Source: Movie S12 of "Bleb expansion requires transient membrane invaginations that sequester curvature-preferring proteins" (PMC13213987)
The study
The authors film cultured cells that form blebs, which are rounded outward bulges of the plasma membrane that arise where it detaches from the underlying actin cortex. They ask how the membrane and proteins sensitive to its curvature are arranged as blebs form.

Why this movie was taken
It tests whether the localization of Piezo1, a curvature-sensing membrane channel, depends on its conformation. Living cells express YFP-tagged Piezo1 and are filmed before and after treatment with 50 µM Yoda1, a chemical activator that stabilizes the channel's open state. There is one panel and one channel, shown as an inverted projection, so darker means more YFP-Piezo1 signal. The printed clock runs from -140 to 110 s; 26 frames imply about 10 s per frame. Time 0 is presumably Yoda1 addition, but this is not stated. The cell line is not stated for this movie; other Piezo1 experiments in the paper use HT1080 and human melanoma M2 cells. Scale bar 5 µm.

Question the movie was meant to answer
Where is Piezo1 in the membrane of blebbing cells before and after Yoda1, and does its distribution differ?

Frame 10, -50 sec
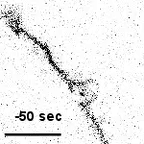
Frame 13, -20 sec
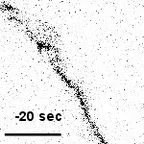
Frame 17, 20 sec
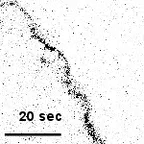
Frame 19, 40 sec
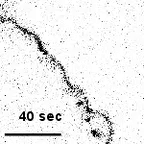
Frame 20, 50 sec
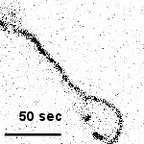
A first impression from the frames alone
A bleb's Piezo1 content looks set as the membrane lifts and is not corrected while the bleb stays out. Seen: the second bleb is sparse in its first frame (-70 s) and the third at -20 s. The third remains largely sparse at 0 and 10 s, across presumed Yoda1 addition. The blebs at 40 and 70 s carry a nearly continuous Piezo1 outline in their first frame, and the low bleb does so by -10 s. No bleb visibly fills or empties while holding its size; outlines densify mainly as blebs shrink. Known: Piezo1 diffuses slowly in other cells, and Yoda1-driven redistribution in filopodia took minutes. Inference: conformation, or local cortical state, may decide which channels travel with the lifting membrane, so the drug would change only blebs born after it acts. This differs from channels equilibrating with bleb curvature. The drug may simply not have acted by 10 s.

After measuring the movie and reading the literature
Blebs keep the Piezo1 level they grew with
In one untreated cell, each of five membrane bulges kept its own sparse or rich level of the channel Piezo1, relative to another membrane protein, for as long as it stayed out; whether an activating drug changes only bulges born after it acts remains untested.

What cannot be shown comes first: nothing here marks when Yoda1 arrives, S12 has no membrane reference, and nobody bleached Piezo1 on a bleb. The drug half of the idea and the mechanism are untested.

A bleb forms when plasma membrane lifts off the cortex and balloons within seconds. The reader proposed that its Piezo1 content is set at that moment. In S12, 4 of 4 blebs whose start is caught show their level in the first frame, and the single bleb spanning time 0 stays at 0.29-0.37 of cortex. Against it, one pre-drug bleb rises 1.7-fold for one frame at nearly constant size, and the spanning bleb loses signal as it shrinks. Only 1 of 2 post-drug blebs is clearly denser than pre-drug ones, and a pre-drug bulge is already intermediate.

S11, an untreated cell with PD-L1 as reference, gives the better test. In 5 of 5 protrusions the Piezo1/PD-L1 ratio shows no detectable drift over 12-40 s: four sit near 0.2, one near 0.65. One bleb doubles its outline with ratio 0.237 then 0.239. The precision is about 20% at best and one interval is much wider. All five belong to one cell. The rich protrusion may not be a fresh bleb, but it shows that a high level needs no drug.

The wording needs correcting: amount is not set as membrane lifts, because Piezo1 rises 4.6-fold after the first frame. Density is set during inflow. On retraction the S11 ratio doubles, mainly because PD-L1 content falls to 0.47 while Piezo1 keeps 0.85; clipping could narrow that gap. In S12, 2 of 4 shrinking blebs densify as conserved content predicts and 2 do not. S10 appears to refill in 4 of 5 blebs, which clipping may explain but not fully exclude.

Published biophysics makes persistence ordinary: Piezo1 diffuses at 0.0021 um2/s and Yoda1-driven entry into filopodia takes over 5 min (PMC9719557). I infer spreads of 0.2-0.6 um in 6-40 s, against arcs of 3-8 um. The gate during inflow could be curvature, conformation, tethering or mobility, which Yoda1 raises (PMC12820997).

The source paper reports exclusion, SBI enrichment and the Yoda1 increase (Fig. 4; Fig. S4) and mentions redistribution on retraction, without per-bleb kinetics. What remains new is the flat ratio on individual blebs, in one cell. I put little exchange on an expanded bleb at 60%, and the drug claim at 10%. Raw two-channel data with bleached expanded blebs would decide.

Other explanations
1. Curvature equilibrium (the paper's view: excluded from the convex bleb, held in SBIs). For: SBI/bleb enrichment about 5.7x for Piezo1 and below 1 for PD-L1 (Fig. 4D); four of five S11 protrusions settle at the same ratio of about 0.2, as an equilibrium would also give. Against as sole account: slow diffusion; W stays 3x richer at similar size. Curvature may still be the gate at entry. About 30%.
2. Refilling from SBIs on retraction. For: S11 ratio doubles, first near the base; S10 rims brighten in 4 of 5 blebs. Against: no rise in S11 Piezo1 content; S10 is black-clipped. About 30% as a contributor; compatible with the main account, which concerns expanded blebs.
3. Optical: single-plane tilt or focus, no dye in S12, edge cropping, hand traces. Probably explains the b2 excursion and part of b3-b5 differences; does not explain S11.
4. Drug not yet acting at 10-20 s. Not excluded; fatal to the spanning-bleb test.
5. Local cortex or region sets density without drug. For: W in S11, low bulge at 0.6 before time 0, b4 and b5 differing at the same time. Not separable from drug in S12.
6. W may be a folded or ruffle-like protrusion, not a fresh bleb; its birth was not clean. Possible, so it is not counted as birth evidence.
7. Bleaching or display drift: no trend in S12 background or mean. Rejected.

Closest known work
Nearest: PMC9719557 (opened, passages). Same: Piezo1 diffuses slowly (0.0021 um2/s) and redistributes into filopodia over more than 5 min after Yoda1; sorting also on tethers pulled from blebs. Different: filopodia and tethers, no expanding blebs in time. What is left as new: the per-bleb ratio staying flat from growth on, in one cell.
PMC13213987 (opened; source): same exclusion and Yoda1 effect, curvature account, no within-bleb kinetics.
PMC12820997 (opened, passages): mobile and immobile Piezo1, Yoda1 raises mobility; no blebs in passages read.
PMC9016622 (opened, passages): Yoda1 reduces blebbing, Piezo1 aggregates align with cortical F-actin; no per-bleb Piezo1 kinetics in passages read.
PMC4632591 (abstract only): retraction model, no Piezo1.
Searches in checks found no report of Piezo1 level being fixed during bleb growth.

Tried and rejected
Bleaching or display drift in S12 (no trend). Total along outline (density x L) as evidence of refilling: rejected, section density scales with area. S10 rim totals: undecidable from black clipping; bleb A 9, 18, 98, 82k at offset 0, 104, 100, 142, 112k at offset 10; bleb C 164, 165, 254, 165k at offset 10 still peaks. PD-L1 saturation: at most 2% of rim pixels. S8 left bleb: Cav1 at or below background. Outline gap fraction: not discriminating. Content conservation as a general rule: rejected as general, since only 2 of 4 shrinking S12 blebs obey it. FRAP, drug tracer and raw intensities could not be obtained.

